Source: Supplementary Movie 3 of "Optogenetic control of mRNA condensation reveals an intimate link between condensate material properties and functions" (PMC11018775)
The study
The authors built a light-activated protein, optoMCP-FUS, that is designed to cluster under blue light and to bind chosen mRNAs. They use it in living cells to ask how gathering mRNAs into condensates affects translation.

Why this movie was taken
It is part of the basic description of the tool, in a cell expressing a low level of it. The cell is an immortalised mouse embryonic fibroblast whose endogenous β-actin gene carries 24 MBS (MS2 binding site) loops in its 3' untranslated region. optoMCP-FUS joins the MS2 coat protein (stdMCP, binds MBS), Cry2 (blue-light sensitive), mCherry and the disordered region of FUS. The single greyscale channel is mCherry, so it shows optoMCP-FUS, whether free or bound to tagged mRNA; there is no separate mRNA label. Widefield microscope, one frame every 155 ms, printed clock 0 to 30 s. No scale bar is visible and none is stated. The movie's description mentions no blue-light activation.

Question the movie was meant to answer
How is the mCherry signal distributed in a cell with little optoMCP-FUS, and how does it behave over time?

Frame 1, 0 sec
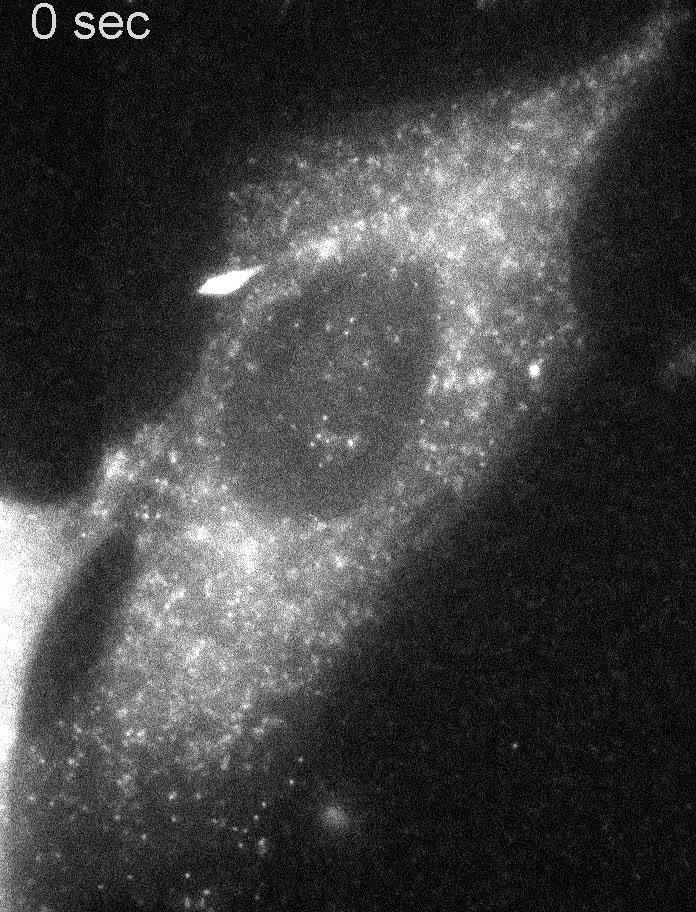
This fibroblast transcribes β-actin mRNA from its own gene, exports it and translates it in the cytoplasm, and each tagged transcript carries 24 MBS loops in its 3' untranslated region. The stdMCP part of optoMCP-FUS binds those loops, so one mRNA can gather many mCherry copies and stand out as a point above the unbound protein. Cry2 oligomerises under blue light, and the FUS disordered region favours weak self-association, so the tool should draw its bound mRNAs together when lit. No activation is mentioned here, so the movie probes the baseline: whether low expression leaves mRNAs dispersed and mobile.

At the start the cell looks largely dispersed. Hundreds of small puncta fill the cytoplasm, blurring together in the thick region around the nucleus and separating in the thin periphery, where they are probably single mRNAs or small groups. Two hazier patches are already richer in signal: one beneath the nucleus on the side of a far brighter neighbouring cell, which presumably expresses more of the protein, and one at the nuclear edge near an intense spindle-shaped body at the cell margin. The nucleus is dimmer, with sharp points that could be nascent transcripts or mRNAs awaiting export, though spots above or below it would also project there. One larger spot near the opposite margin and the spindle-shaped body are exceptions; without an mRNA label, neither can be called an mRNA condensate.

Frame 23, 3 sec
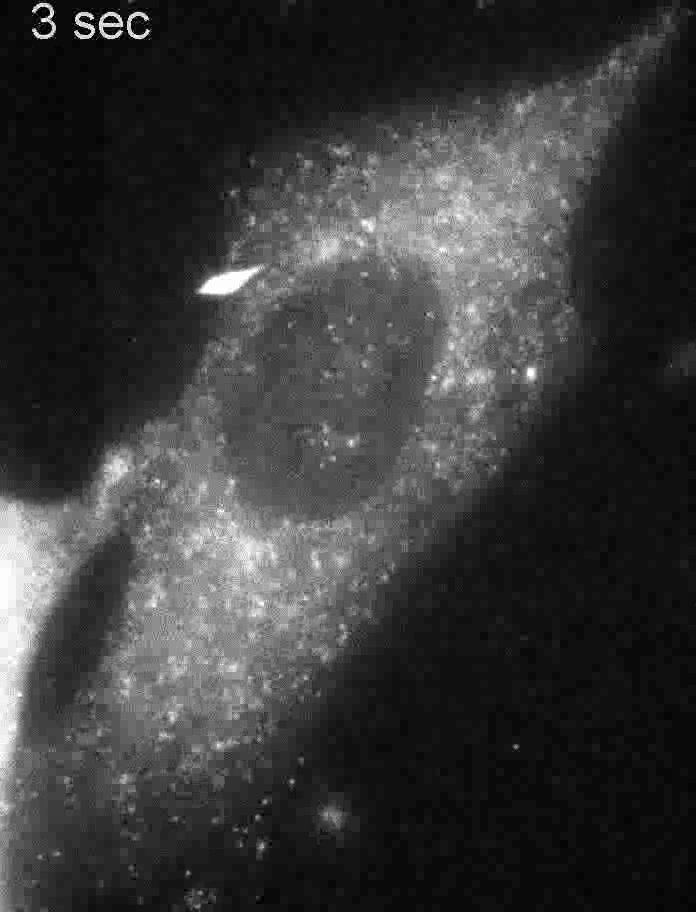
The cytoplasmic puncta are mobile and stay dispersed: within three seconds the fine pattern around the nucleus has rearranged, yet no region gathers them into larger bodies. If they are tagged mRNAs, this fits small ribonucleoprotein particles diffusing through crowded cytoplasm, perhaps slowed by ribosomes or cytoskeletal contacts. Crowding, focus and compression prevent following most of them individually, so I cannot separate diffusion from directed transport.

Mobility is not uniform. Within the nucleus, at least one bright point in the lower group holds its position, as expected for a transcription site but also for a retained transcript. The larger cytoplasmic spot, nearer the cell margin than the nucleus, shifts only slightly, and the spindle-shaped body stays put. Neither grows visibly; both are too bright for the display to show gain or loss of protein at their centres, and exchange with the surroundings cannot be judged.

The earlier reading of the peripheral puncta needs caution: several barely move, and a similarly fixed point lies outside the cell, so some may be anchored mRNAs and others material stuck to the glass.

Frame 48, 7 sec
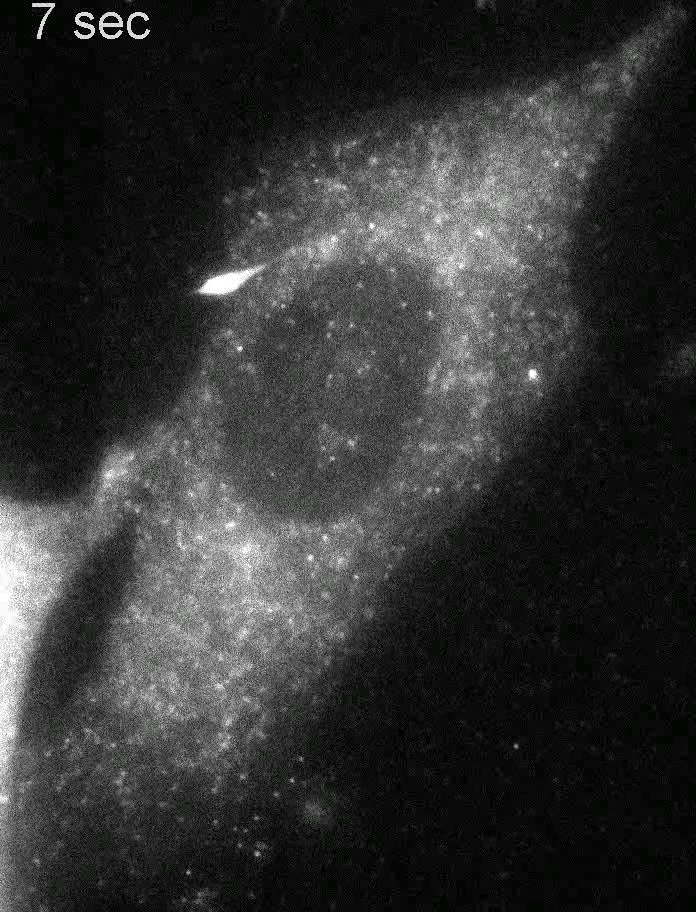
The cell keeps its optoMCP-FUS dispersed: over these four seconds the cytoplasmic puncta reshuffle again without gathering into larger bodies. Encounters must be frequent in such a crowded cytoplasm, so any self-association through FUS or Cry2 is probably too weak at this expression level to hold particles together visibly. The finer grain late in the interval reflects a change in compression, so I would not read sharper puncta as new assembly.

In the nucleus, the bright point in the lower group still holds its place, strengthening the case for a tethered site, perhaps an active β-actin gene. But the nucleus shows more points than the few β-actin gene copies expected, so most are probably released mRNAs or cytoplasmic particles lying above or below. One sharp point now sits at the nuclear rim, but its brief appearance cannot show export. The larger cytoplasmic spot and spindle-shaped body remain essentially in place, without visible growth or fusion.

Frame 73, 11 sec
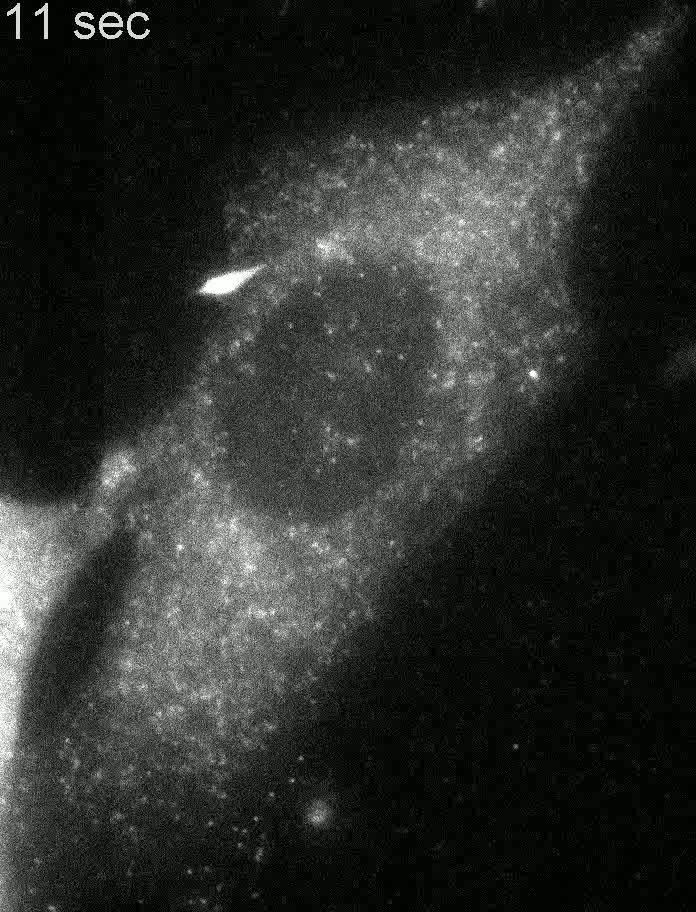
Particles keep meeting and separating in the cytoplasm, and four more seconds produce no lasting large body. Near the brighter neighbour, a patch of cytoplasm briefly brightens and is gone within about a second, as expected if particles merely overlap in projection or associate weakly; a stable condensate should have persisted. By contrast, the haze-like patches beneath the nucleus and at its edge near the spindle-shaped body have stayed since the start, so they may be thicker or more crowded cytoplasm.

Nuclear particles prove less mobile than cytoplasmic ones. The bright point in the lower group is still in place, and points recur at the same spots after about four seconds more often in the nucleus than in the cytoplasm; others shift locally or vanish. Similar compartment behaviour is known for another endogenous mRNA in mouse fibroblasts, where about 58% of nuclear but only 30% of cytoplasmic molecules were stationary (PMC13197786). Immobility alone therefore cannot mark a transcription site. The sharp point at the rim is no longer distinct; it may have been released, lost focus or bleached, so it is not evidence of export.

Beyond the cell's visible thin margin, a diffuse object brightens and sharpens again, as it also did in the first three seconds, while the fixed glass-bound point stays sharp. It is probably a vesicle or debris swinging through focus, not growing by recruiting optoMCP-FUS. The larger cytoplasmic spot and spindle-shaped body show no visible growth.

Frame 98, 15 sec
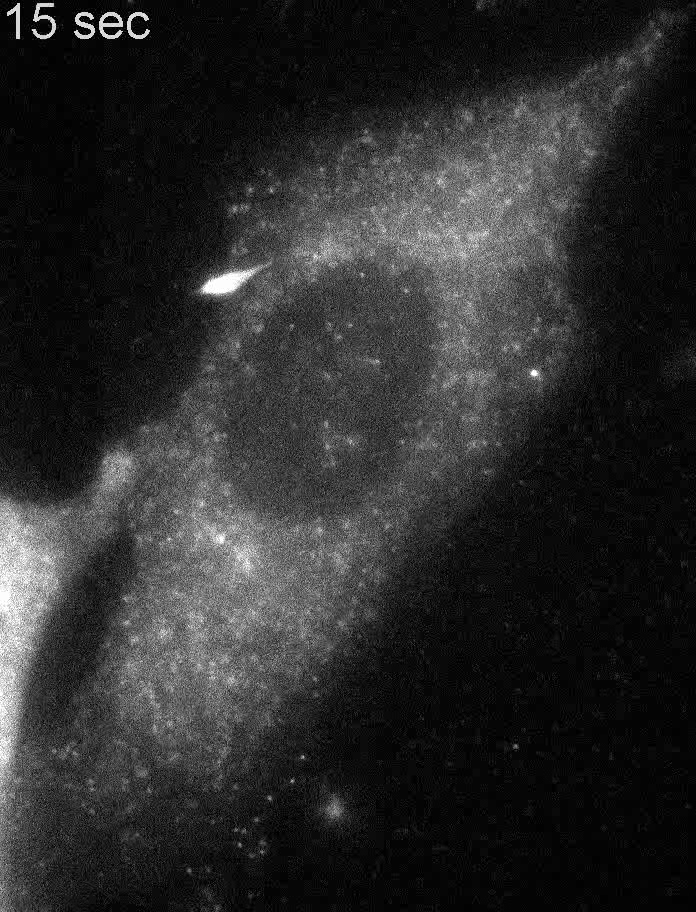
The cell still builds no lasting large body, but its richer patches outlive chance overlap. Just beneath the nucleus, on the brighter neighbour's side, the patch present since the start stays about a quarter brighter than its surroundings, and within it one or two brighter points are visible for about the last two to three seconds. I cannot tell whether these are the same particles. The cell may simply be thicker there, or a few mRNAs may be held together by weak association or a shared anchor. On the opposite side of the nucleus, the patch at the nuclear edge near the spindle-shaped body, also present since the start, now loses about half its contrast and fades into its surroundings. That concentration is therefore reversible, or part of it leaves focus.

In the nucleus, the lower group stays within one region around its brightest, fixed point while the particles beside that point shift locally. A point on the side facing the spindle-shaped body also sits in the same place at both ends. Several nuclear particles therefore seem constrained, so immobility alone does not identify a transcription site.

The diffuse object outside the cell fades, returns and shifts sideways, supporting motion through focus. The larger cytoplasmic spot and spindle-shaped body show no visible growth.

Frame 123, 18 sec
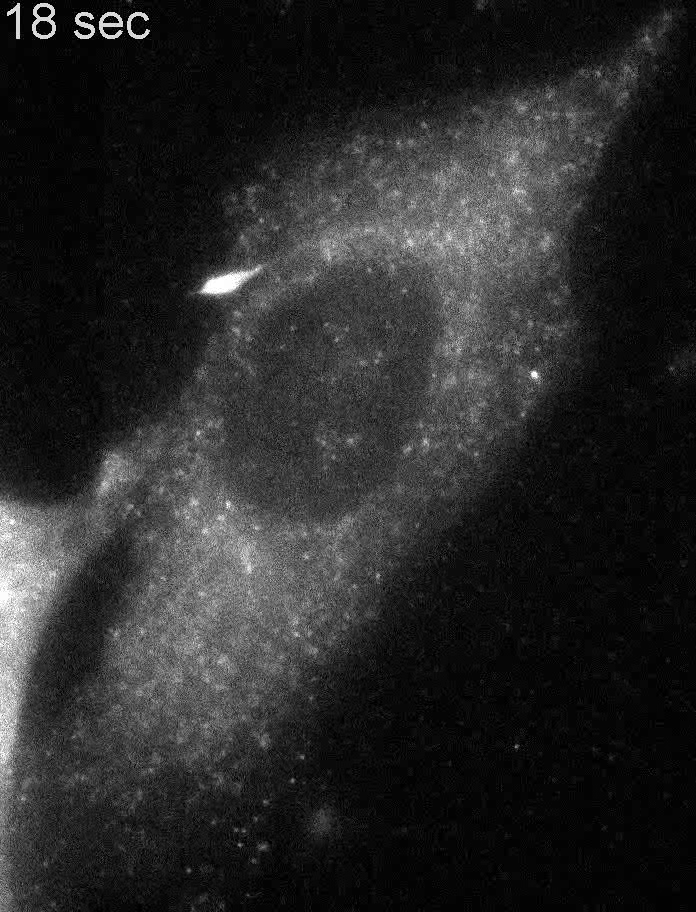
The cell now separates two behaviours within the optoMCP-FUS-rich patch beneath the nucleus. Of the two bright points seen there at 15 s, the one nearer the neighbouring cell fades within about a second, while the concentration beside it, which coincides with the long-standing patch, stays in almost the same place to 18 s, varying in brightness without clearly growing. A shared anchor, such as cytoskeleton or endoplasmic reticulum, or locally thicker cytoplasm would probably explain this better than a condensate recruiting its surroundings, though a small, stable mRNA cluster remains possible. The patch at the nuclear edge near the spindle-shaped body stays faint for most of the interval and starts to recover at its end. Elsewhere, cytoplasmic particles keep reshuffling without coalescing.

In the nucleus, the point facing the spindle-shaped body moves little and the brightest point of the lower group holds its position, but the rest of that group rearranges within its region. This would be expected of mRNAs confined by chromatin near a tethered site; cytoplasmic mRNAs in a fold of the nuclear envelope could look similar. The larger cytoplasmic spot remains in place without visible growth.

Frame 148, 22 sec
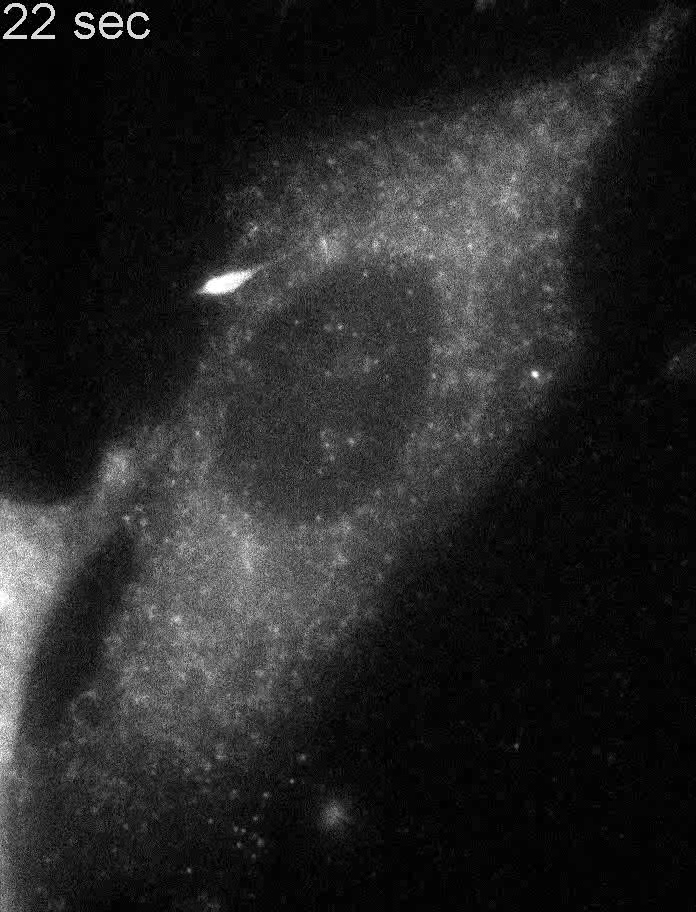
The cell restores one local concentration, still without building larger bodies. The patch at the nuclear edge near the spindle-shaped body, which had faded by 15 s, regains its earlier contrast at the same site by about 20 s. Return to one place suggests a standing feature, such as thicker cytoplasm, a membrane or a cytoskeletal anchor that mRNAs repeatedly occupy, or one that moves through focus; new condensation would not need to choose the same site. The concentration beneath the nucleus also keeps its place, elongated and fluctuating but neither growing nor rounding up. A liquid-like condensate would be expected to become round, so this too favours a fold of thicker cytoplasm or particles held along a filament or membrane. Around both, mobile particles reshuffle. In the thin periphery below, several points keep their relative arrangement, fitting anchored mRNAs or material stuck to the glass.

In the nucleus, the same bright point of the lower group persists while its companions rearrange, the pattern expected of a tethered site among confined mRNAs; the point facing the spindle-shaped body moves little.

Beside the gap facing the neighbour, signal outlines a small ring for the last half second, possibly around a vesicle, though chance alignment is equally plausible. The diffuse object outside the cell wanders but keeps returning to the same small area, so it is probably loosely tethered.

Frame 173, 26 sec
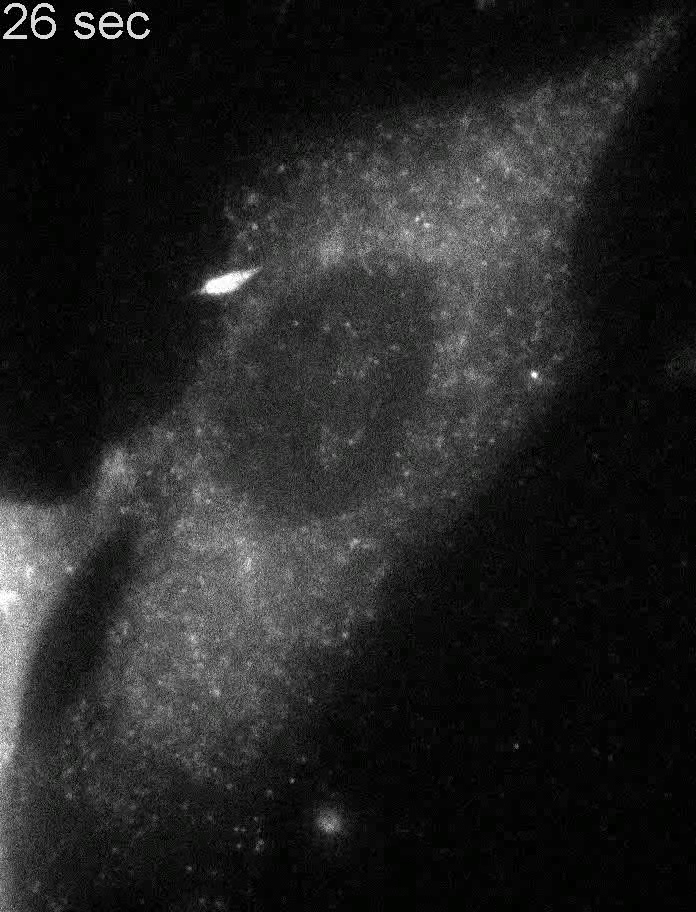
The cell still keeps optoMCP-FUS dispersed, and order among its mobile particles proves short-lived. The ring beside the gap breaks up within about a second, and a curved string and a short row of points near the lower edge of the thick cytoplasm are just as brief. The ring's bright outline is lost before the dark space it surrounded, so neither chance alignment beside a dark gap nor a vesicle leaving focus can be excluded. A close pair of points above the nucleus appears only at the end, too briefly to show association.

Longer-lived retention continues locally. The concentration beneath the nucleus keeps its place and irregular shape, and the recovered patch at the nuclear edge near the spindle-shaped body persists while fluctuating. Both fit thicker cytoplasm or a shared anchor; neither visibly grows.

In the nucleus, the point facing the spindle-shaped body stays in place, and so does the brightest point of the lower group, which is dimmer, as the whole cell is, but has not moved. Long retention suits a tethered gene, yet a confined mRNA would look the same at this duration. The object outside the cell sharpens again as it wanders, without evidence of recruitment.

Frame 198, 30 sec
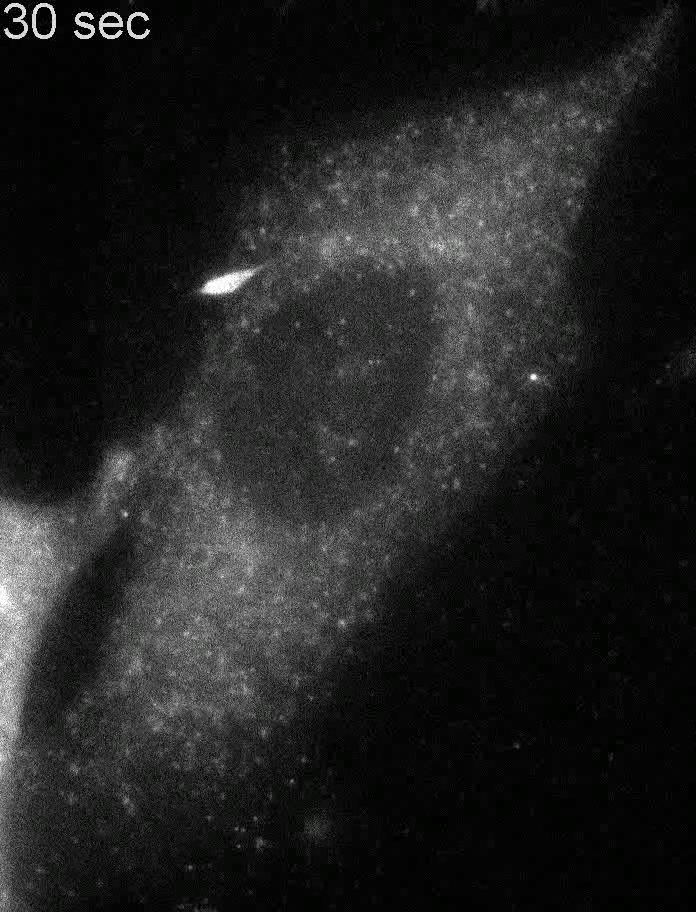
The cell ends the movie with optoMCP-FUS still dispersed, and its longest-lived local concentrations remain. The patch beneath the nucleus softens towards 30 s, but it stays about a fifth brighter than its surroundings, as it was at the start, so it has neither dissolved nor grown. Thicker cytoplasm or a shared anchor still explains it best. The patch at the nuclear edge near the spindle-shaped body also persists without growing. Elsewhere, the close pair above the nucleus is lost within about a second, and short bright streaks near the gap are equally brief. A point at the gap's tip can be followed for about three seconds and becomes brighter in the last one; a particle coming into focus or meeting another would look the same, so this is not evidence of assembly.

In the nucleus, the point facing the spindle-shaped body moves little, and the brightest point of the lower group still holds its place, though its identity is uncertain. The object outside the cell blurs and dims, as expected if it leaves focus.

Over 30 s, then, low expression gives mostly small puncta, mobile in the cytoplasm and more confined in the nucleus. This fits dispersed mRNAs, but without an mRNA label it cannot prove single molecules.

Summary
The fibroblast makes β-actin mRNA carrying 24 MBS loops. stdMCP binds these loops, so one transcript can gather enough mCherry to stand out as a point. Cry2 and FUS could then cluster bound mRNAs, but no activation is mentioned here. At 0 s, hundreds of small puncta fill the cytoplasm, with fewer in the dimmer nucleus. By 3 s the cytoplasmic pattern has rearranged, and it keeps doing so to 30 s without building large bodies, as expected for small ribonucleoprotein particles moving in crowded cytoplasm. Nuclear points move less. Two hazier concentrations are standing features: one beneath the nucleus lasts from 0 to 30 s, and one at the nuclear edge fades at about 12 to 18 s and returns at the same site. A ring at 22 s breaks up within about a second. A larger cytoplasmic spot stays nearly in place; its later, smaller appearance can come from bleaching of an overexposed spot. The cell loses almost 40% of its signal, about equally in nucleus and cytoplasm, probably by bleaching, so fewer distinct puncta late in the movie need not mean that particles dissolved.

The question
With little optoMCP-FUS, mCherry appears as many small puncta above a diffuse signal, denser in the cytoplasm than in the nucleus. Most cytoplasmic puncta reposition within seconds: after about 4 s, 20 to 28% of positions still hold a punctum, against roughly 11% by chance, while in the nucleus it is 33 to 57% against about 5%. None visibly grows into a large condensate. In the paper's light-activation movie of another cell with the same tool, bright bodies fill the cytoplasm by 18 s; nothing similar happens here in 30 s. The 0 s frame shows the distribution best; comparison with 7, 15, 22 and 30 s shows the reshuffling and the absence of lasting assembly. The movie answers clearly for general distribution and behaviour in this one cell, but only partly for mechanism: without an mRNA label, it cannot show that puncta are single mRNAs, or distinguish diffusion from transport.

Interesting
1. The brightest point in the lower nuclear group stays within about its own width for all 30 s while its companions rearrange around it. It could be an active β-actin gene or a retained transcript; in mouse fibroblasts, over half of the nuclear molecules of another endogenous mRNA were stationary (PMC13197786). I am sure of the retention, unsure of its identity. Intron and DNA FISH, or blocking transcription, would test this.

2. The nucleus has a little under half the cytoplasm's signal, perhaps because optoMCP-FUS enters poorly or, when scarce, is mostly bound to mRNA and leaves with it. Cytoplasm above and below the nucleus would add signal there, so the real difference may be larger. In the paper's confocal activation movie the nucleus is only about a tenth dimmer before clustering, so the protein can enter; that cell's expression level is not stated. The difference is clear, its cause uncertain. Confocal imaging across expression levels, cells without MBS and export inhibition would help.

3. The larger cytoplasmic spot stays nearly in place while nearby puncta reshuffle. It could be an mRNA-rich granule, a lysosome holding mCherry or a protein aggregate. I am fairly sure it is retained, unsure what it is. MBS FISH, a lysosome marker and FRAP would separate these.

